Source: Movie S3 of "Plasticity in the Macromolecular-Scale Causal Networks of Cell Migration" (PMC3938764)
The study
The authors film single H1299 human lung carcinoma cells migrating randomly on fibronectin-coated glass, measure many features of each cell and its cell-matrix adhesion complexes (CMACs), and ask how these features relate to migration speed, in control cells and after changing Rho/ROCK signalling.

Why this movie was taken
It is the example of cells treated with a Rho activator (calpeptin, 25 µg/ml); other movies show control and ROCK-inhibited cells. Cells were serum-starved, plated and treated at once; confocal imaging began 2 h later with treatment ongoing. Left panel: raw images, EGFP-Paxillin (green, marks CMACs) and RubyRed-LifeAct (red, marks F-actin). Centre: EGFP-Paxillin with computed cell outlines (dark blue) and CMAC outlines (red). Right: CMAC tracks, colour-coded for time, up to 10 time points shown. One frame per 5 min for 8 h; printed clock 0 to 480 min. Scale bars (first frame) 50 µm.

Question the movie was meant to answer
Under Rho activator, what are the shape, size and movement of the cells, and the size, position and persistence of their CMACs, over 8 h?

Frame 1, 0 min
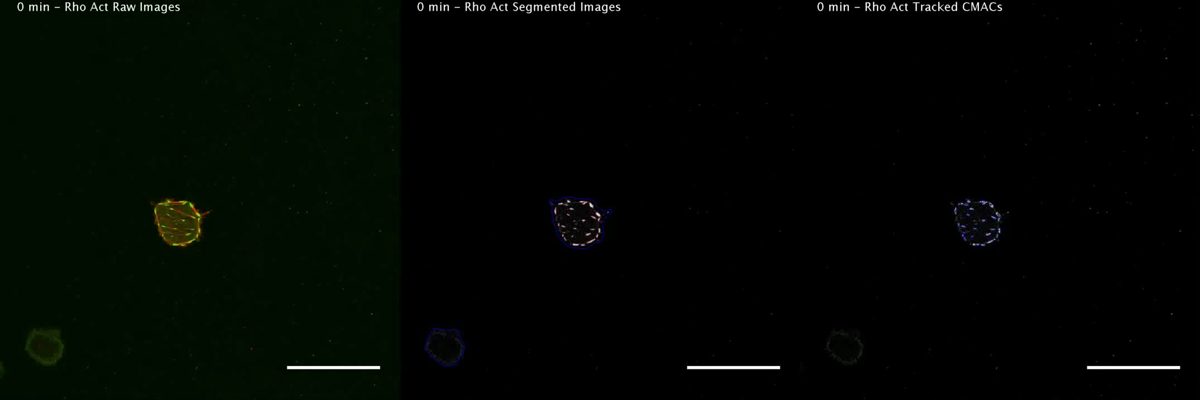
These H1299 cells crawl on fibronectin by coupling actin to the substrate. Integrins bind the matrix, paxillin and other adaptor proteins gather on their inner side to form CMACs, and actin bundles attached there let myosin II pull on the glass. Migration normally needs Rac-driven protrusion at a front, new adhesions beneath it, and release at the rear. RhoA favours the contractile side: through ROCK it raises myosin activity, and through formins it promotes actin filament assembly, which together build stress fibres and enlarge and stabilise adhesions. Calpeptin is used here to raise Rho activity; it also inhibits calpain, whose cleavage of talin helps adhesions turn over in other cells (PMC3319578), so long-lived CMACs could have two causes. The movie tests whether such cells can still polarise and move.

After about 2 h of treatment, the brighter cell already looks contractile and unpolarised. It is compact, about 25 µm across, with no broad lamellipodium. Elongated paxillin-rich CMACs line nearly its whole edge, joined by LifeAct-labelled peripheral bundles, while parallel stress fibres cross the interior, many ending at CMACs. The few thin spikes outside are probably retraction fibres or filopodia. The dimmer neighbour, about 20 µm across, is also rounded but shows no distinct CMACs, perhaps from low reporter expression or weak adhesion, and a blunt, spike-free lobe stands on its rim. Movement and CMAC persistence cannot be judged yet.

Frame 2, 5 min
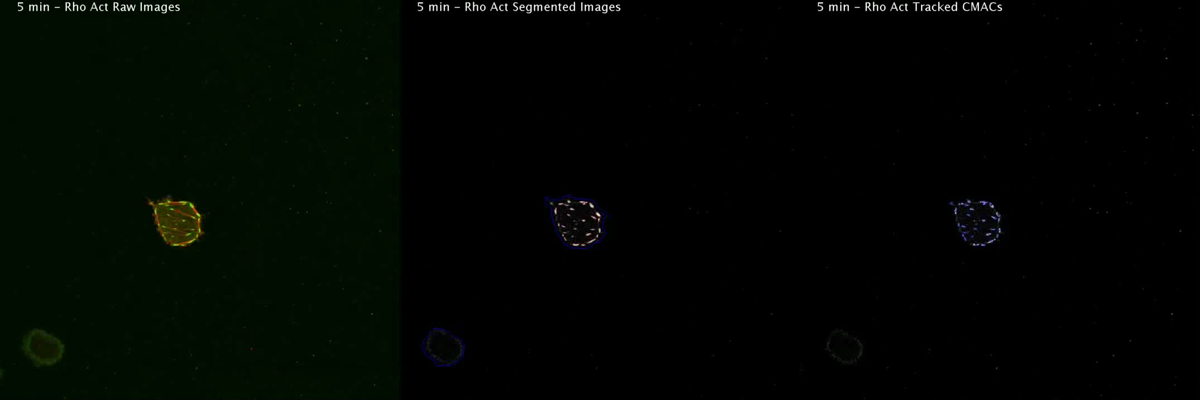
The bright cell holds its grip on the fibronectin while only thin structures at its margin turn over. Nearly every paxillin-rich CMAC along the edge and in the interior can be matched to one in the same place 5 minutes earlier, and the stress fibres keep their direction. Tension is therefore probably balanced across the cell, with adhesions pulling against one another through actin bundles, so the body does not translocate. Five minutes is too short to call the CMACs unusually stable, since mature adhesions in untreated cells often last longer.

The thin spike on one side, which carried a faint paxillin spot near its tip, has largely gone, so that small contact probably let go and the spike retracted. At the opposite upper corner, LifeAct-positive spikes have become more prominent, showing that the cell can still extend actin locally. They have not widened into a lamellipodium, so no front has been established. The dim neighbour stays rounded, but the blunt lobe on its rim has already gone. Such quick, spike-free lobes resemble pressure-driven blebs, which would fit a contractile cortex on a weakly attached cell, although one lobe cannot prove it.

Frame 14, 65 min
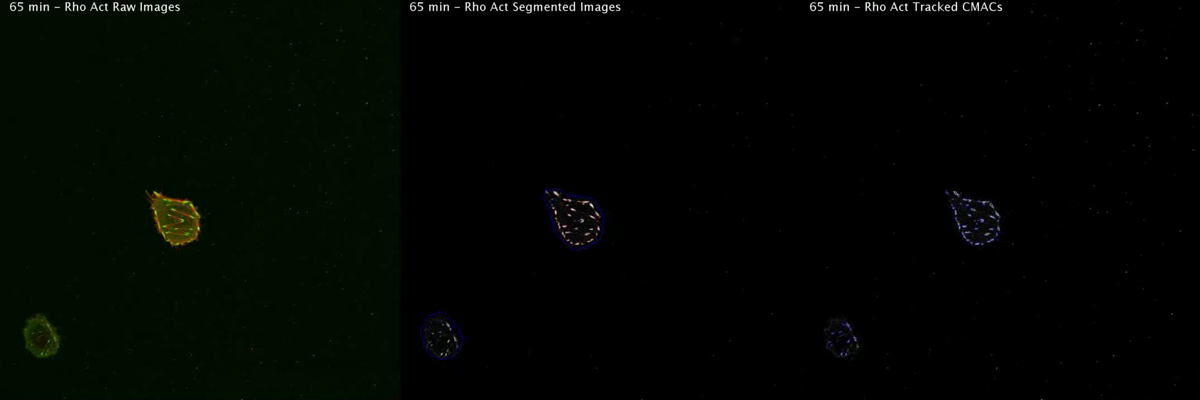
The bright cell is gaining a corner without moving its body. LifeAct-rich spikes at the upper corner repeatedly extended and shrank until, late in the hour, a paxillin-rich, elongated CMAC became established near the tip. Actin bundles now run straight from this anchor along both flanks, giving a teardrop outline. The protrusion was probably stabilised when its new adhesion came under myosin tension, but it stays narrow, with no lamellipodium. Along the opposite edge, CMACs largely keep their places, so anchorage there probably prevents the new contact from pulling the cell forward. Their persistence over an hour is more telling than the earlier 5-minute comparison, though it does not separate Rho activity from calpain inhibition.

The dim neighbour moves more than the bright cell: while still round it creeps about 5 µm, a quarter of its diameter, and its trailing edge follows. Blunt lobes without spikes swell and vanish at changing places on its rim within 5 to 10 minutes, probably blebs driven by cortical contraction. From about 35 to 50 min it also assembles distinct CMACs with faint actin fibres. Low reporter expression therefore does not by itself explain their earlier absence; late attachment and build-up of tension is more likely, since a focus shift should also have altered the bright cell.

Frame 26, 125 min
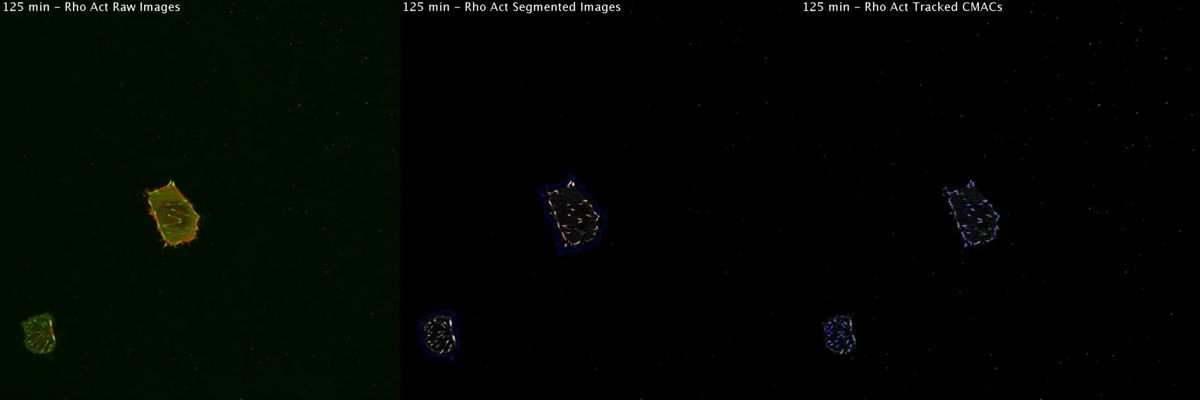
The bright cell adds a second anchored corner, again without moving its body. For the first half hour its outline holds, apart from spikes flickering at the older corner. Then, within about 10 minutes, a narrow LifeAct-rich protrusion breaks out from the edge beside that corner. A strong paxillin-rich CMAC forms at its tip, the space between the corners fills in, and actin bundles border the new edges, turning the teardrop into a polygon. Local actin assembly can evidently still outrun contraction briefly, but the new edge is probably soon captured by tension between adhesions. The opposite edge and the V-shaped interior pair of CMACs hold position, so this is spreading in place, not migration.

The dim neighbour keeps maturing its grip: its CMACs become brighter, more numerous and radially elongated, and one side straightens to slightly concave along a thick actin bundle linking large CMACs. That supports tension building after late attachment, although it too stays put.

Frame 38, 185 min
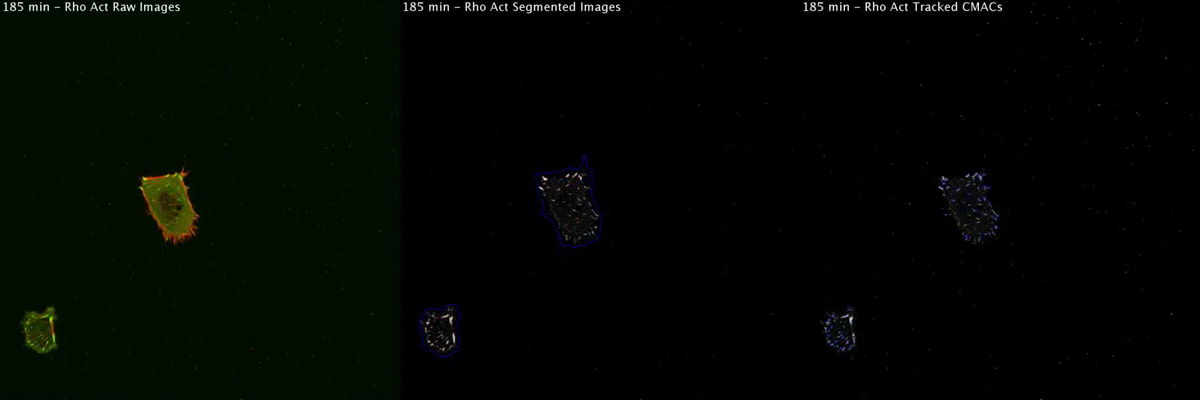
The bright cell is now redistributing its grip instead of merely adding corners, a first hint of asymmetry. Around 155 min LifeAct-rich spikes shoot from both upper corners. Within about 10 minutes the edge advances between them, and by 185 min it is straight, bordered by an actin bundle and anchored by large, elongated CMACs. Meanwhile the V-shaped interior pair, stable for over two hours, fades between 145 and 165 min, and CMACs along one flank weaken. Adhesions can therefore disassemble under calpeptin. Tension probably shifted to the new anchors, although a nucleus-like dark zone appearing at the same time suggests a slightly different optical section could exaggerate the interior loss.

The opposite edge bristles with actin spikes and retreats only slightly, so the cell mostly elongates. It still lacks a broad lamellipodium.

The neighbour builds a second CMAC-anchored actin bundle along its upper edge by 155 min. Small protrusions later bulge past its upper corners, while the thick side bundle persists and the body stays put.

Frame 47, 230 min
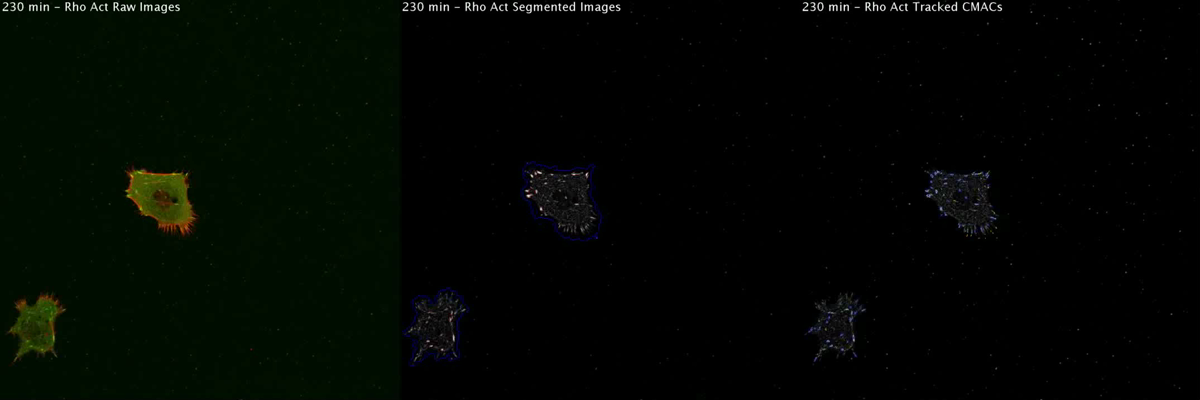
The bright cell opens a new protrusive site on its flank instead of extending the upper edge it built before, so the asymmetry noted at 185 min has not become a persistent front. Short LifeAct spikes dot this flank by 200 min. By 210 min its upper corner has burst outward, with a smaller protrusion below and a concave edge between. Within 5 to 10 minutes the gap fills, and paxillin-rich CMACs and bordering actin secure a wider polygon, repeating the protrude-then-capture sequence. The opposite end draws in by about 3 µm, leaving radial actin spikes, probably retraction fibres still attached at CMACs. The nucleus-like zone shifts about 4 µm toward the new protrusion, so the body is beginning to follow.

The neighbour changes more sharply. Its side bulges and lower spikes grow from 210 min. Between 220 and 230 min its area rises by about 40% and it becomes multi-cornered, with LifeAct-rich tips. The upper bundle and most strong CMACs shrink or disappear, whereas the thick side bundle thins but stays anchored. Its contractile grip has probably relaxed in part, enough for actin protrusion to dominate, although a local focus change could exaggerate the adhesion loss.

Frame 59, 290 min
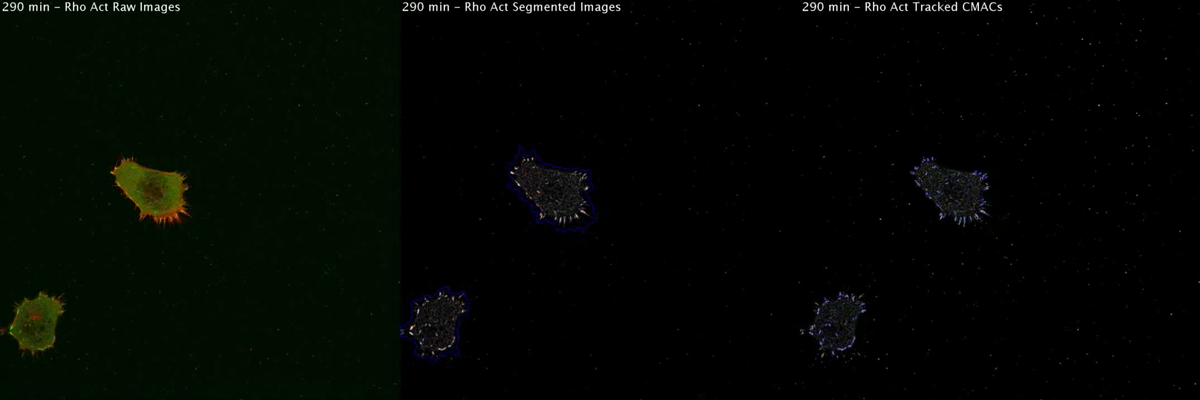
The bright cell makes its clearest displacement yet, and rear withdrawal comes before the new protrusion. Between about 235 and 260 min its lower end retracts by roughly 8 µm, and the nuclear zone moves about 5 µm toward the opposite upper corner. Only then, from 260 min, do LifeAct spikes push out there. The spaces between them fill by 280 min, leaving a narrow, CMAC-tipped extension bordered by long actin bundles, while the nucleus advances another 2-3 µm. The neighbour barely shifts, so this is not stage drift. Contraction probably pulled the body forward once part of the rear let go. A dense fan of actin spikes, many ending at CMACs, still holds the trailing end and probably limits further movement, whether through tension or calpain inhibition. Interior CMACs also fade, leaving adhesion mostly at the rim.

The neighbour fills the gaps between its corners by 250 min, then draws in its lower spikes and becomes smoother, ringed by radial CMACs. It shrinks only about 10% from its peak and stays roughly twice as large as at 185 min, so most of the burst has been kept as spread area and contraction has only trimmed the edge. A small LifeAct-positive cluster also appears beside its nucleus from about 250 min.

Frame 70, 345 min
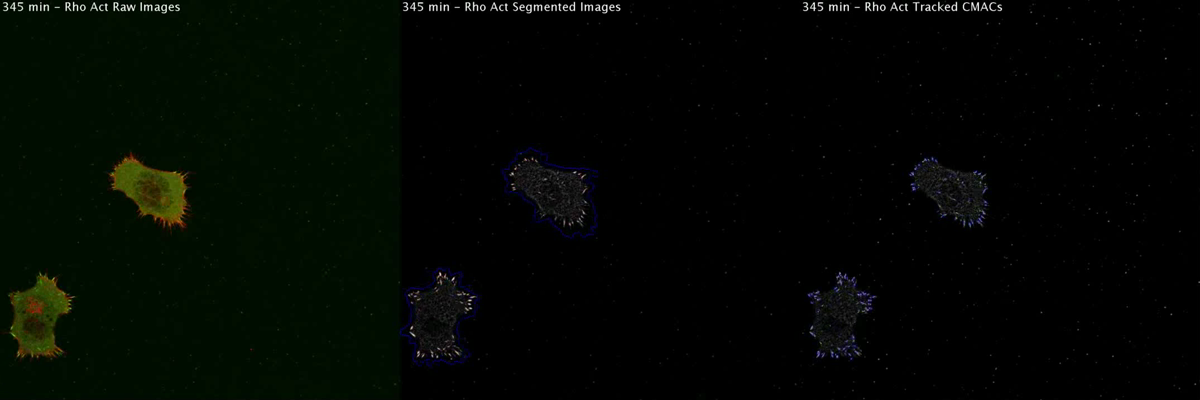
The neighbour breaks out a second time and enlarges by nearly half, adding to the area it kept from the first burst. A single LifeAct spike at its upper end thickens into a narrow protrusion by 310 min, and paxillin gathers at the tip by 320 min as spiky corners appear on both sides and at the lower end. The gaps between the upper corners then begin to fill, and by 345 min radial, elongated CMACs crowd both ends while the sides curve inward. The strong side CMACs and the interior ones fade, so tension has probably shifted onto the two ends. With both ends anchored, the cell elongates, mostly upward, rather than crawling. A nucleus-like dark zone also becomes clearer, so a focus change may exaggerate the interior loss.

The bright cell's displacement has stalled. Its nuclear zone stays put, its leading end only broadens slightly behind rim CMACs, and its trailing spikes shorten but remain attached. The earlier step was therefore not the start of persistent migration, probably because rear adhesions still resist the pull.

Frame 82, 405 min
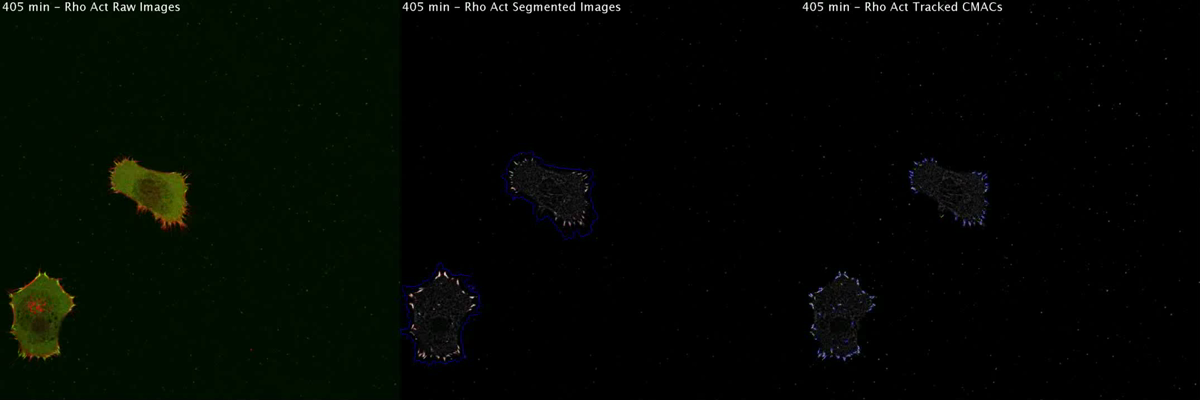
The neighbour turns its latest protrusions into a stable, evenly anchored shape, which supports the earlier impression that they would hold. Its upper tip and side corners keep their places while the edge advances between them. The notch on one upper flank fills by about 375 min, and the inward-curving side below it becomes shallower. Afterwards the outline barely changes: paxillin-rich CMACs concentrate at the corners, and LifeAct-labelled bundles arc between them. Tension now probably spans many corners rather than just the two ends, so the cell spreads without crawling. A persistent LifeAct-positive cluster beside the nucleus may be actin on internal membranes, but its identity is uncertain.

The bright cell remains stalled, its nuclear zone and leading end in place. At its rear, one lower flank is drawn into a spiky corner by 365 min. Between 385 and 395 min that corner gives way and the edge pulls nearly straight, before small spikes reappear. Local adhesions there probably released, but the remaining CMAC-anchored rear corner still holds, so this partial release yields no net step.

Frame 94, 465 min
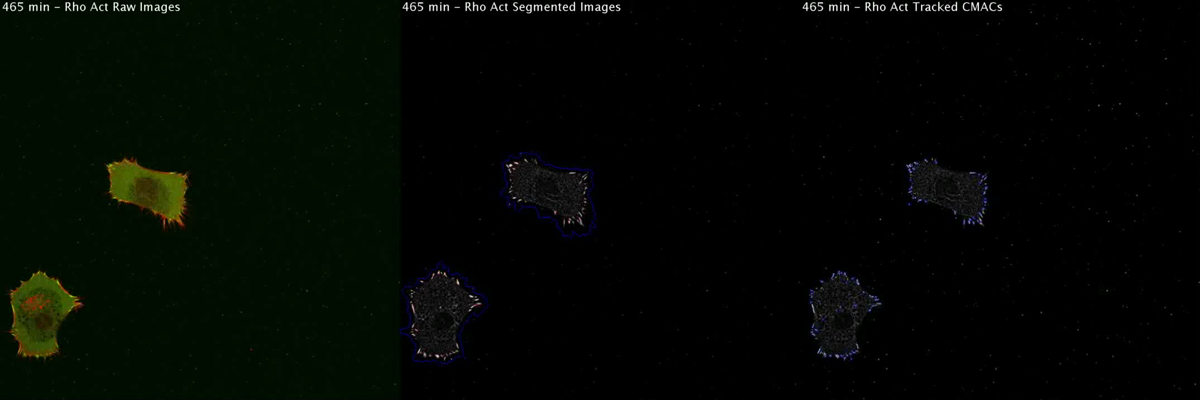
Both cells keep remodelling their anchored corners without setting up a persistent front. The bright cell sends a short LifeAct-positive spike from the lower flank of its former leading end by 425 min. The edge around it then fills in, and rim CMACs border a broader, squarer end by 465 min. Meanwhile the lower part of its rear draws in, leaving a smoother, slightly concave edge that ends at one spiky, CMAC-rich corner. Local protrusion and release therefore coincide, but the nuclear zone barely shifts and the far side keeps its row of CMACs. Attachment there probably still holds the body, so the cell changes shape more than position.

The neighbour draws one side corner outward by a few micrometres in small steps, and the edge below it becomes more concave, probably as tension builds between the new tip and the lower end. Its other corners largely hold, although the 405 min note's "stable" shape now looks temporary. Its LifeAct cluster becomes more diffuse, arguing against a fixed structure, although focus could contribute.

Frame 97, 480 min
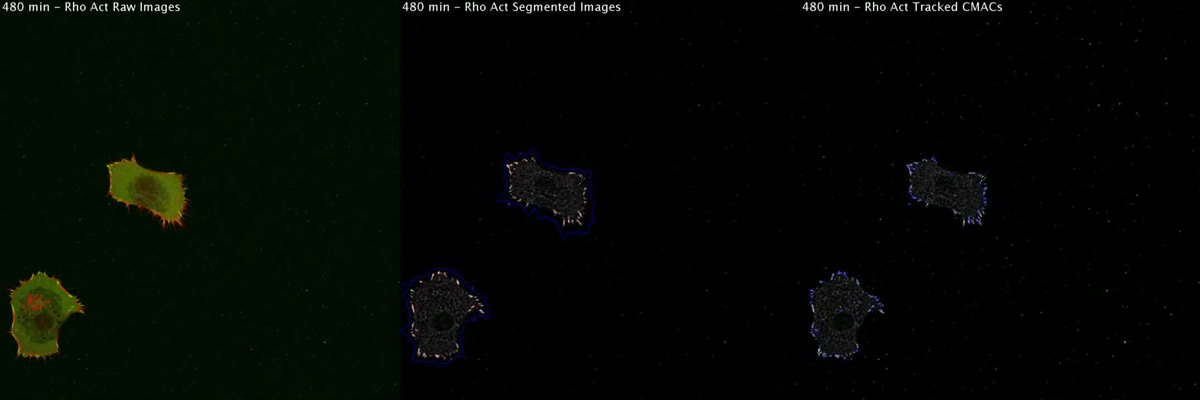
The neighbour repeats, at one corner, the protrude-then-capture cycle that has governed both cells. By 470 min a LifeAct-rich protrusion shoots from its side corner. It thins to separate spikes by 475 min and shortens by 480 min, while the corner behind fills in slightly and keeps its paxillin-rich CMACs. Actin assembly probably briefly outran contraction, and only the part backed by adhesions was kept. The other corners and the nucleus-like zone stay put. The LifeAct puncta remain clustered beside that zone, so their earlier spreading did not mark loss of the structure.

The bright cell only exchanges rim spikes, including a new one on its upper edge, as its CMACs hold.

Over 8 h both cells protrude, dismantle adhesions and spread, but neither keeps a front. The bright cell's centre ends about 23 µm from its start, nearly all of it gained by 290 min as spreading gave way to rear withdrawal. The neighbour's centre moves about 17 µm, first by creeping while round and then mainly by spreading. Strong rim anchorage probably limits both. The movie cannot separate Rho activity from calpain inhibition, and two cells alone cannot show how speed differs from controls.

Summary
These H1299 cells grip fibronectin through paxillin-rich CMACs joined by actin bundles. They reshape by extending narrow actin protrusions, capturing the tips with new adhesions and filling the gaps between corners. At 0 min the bright cell is compact, with rim and interior CMACs and stress fibres. It adds anchored corners by 125 min, starts losing interior adhesions at about 145 min and widens on one flank at 205-230 min. Its rear then withdraws and its nucleus advances (235-260 min), a new end extends (260-290 min), and it stalls. Its centre ends about 23 µm from the start; its rear edge moved only about half as far, because spreading accounts for much of the shift.

The neighbour starts round and bleb-like at its rim, creeps about 5 µm in the first hour and assembles CMACs from about 35 min. It spreads in two bursts (220-250 and 300-345 min), keeping most of each gain, and is many-cornered by 405 min. Strong rim anchorage, incomplete rear release and lack of a lasting front probably limit both cells.

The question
The movie answers partly. The cells begin compact, about 27 and 20 µm in mean diameter (0 min), and end polygonal, about 48-51 µm in longest dimension (480 min), with spiky corners and no sustained lamellipodium. Area rises about 1.8-fold in the bright cell and 4-fold in the neighbour. Movement is slow and episodic, with net shifts of about 3 and 2 µm/h. CMACs are elongated, typically 2-4 µm long. The bright cell holds about eight to ten interior CMACs until 185 min and three or fewer from 210 min, leaving mainly rim and corners. Some interior ones lasted over two hours. Lifetimes across the population are not readable because tracks show at most 10 time points. For comparison, the single cell in the study's control movie covers about 1,900-2,200 µm² and moves about 71 µm in 6.75 h; the two cells here stay at or below about 1,240 µm². That direction fits limited spreading and slow movement, but so few cells cannot establish a drug effect or separate Rho from calpain.

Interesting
Both cells lose interior CMACs and spread despite continued treatment (125 versus 405 min). Rho activation may wane, or spreading may redirect tension to the rim. Confidence is moderate, because focus may have shifted as nuclei became visible. TIRF imaging with a RhoA biosensor and drug replenishment would test this.

The neighbour spreads like a ratchet: bursts at 220-250 and 300-345 min are separated by a pause in which spikes withdraw but most area is kept. Rac-driven protrusion may alternate with Rho-driven tension that consolidates new adhesions. The shape changes are clear; the mechanism is a guess. Simultaneous Rac and RhoA biosensors, plus a direct Rho activator that spares calpain, would test it.

The neighbour gains a LifeAct-positive cluster beside its nucleus at about 250 min, which grows until about 370 min and is still present at 480 min. It could be actin on endosomes or Golgi, or a reporter artefact, since red tags can be cleaved from fusion proteins and accumulate in lysosomes (PMC10085801). I am confident it exists but unsure of its identity. Endosome, Golgi and lysosome markers, with phalloidin staining of cells lacking LifeAct, would distinguish these.

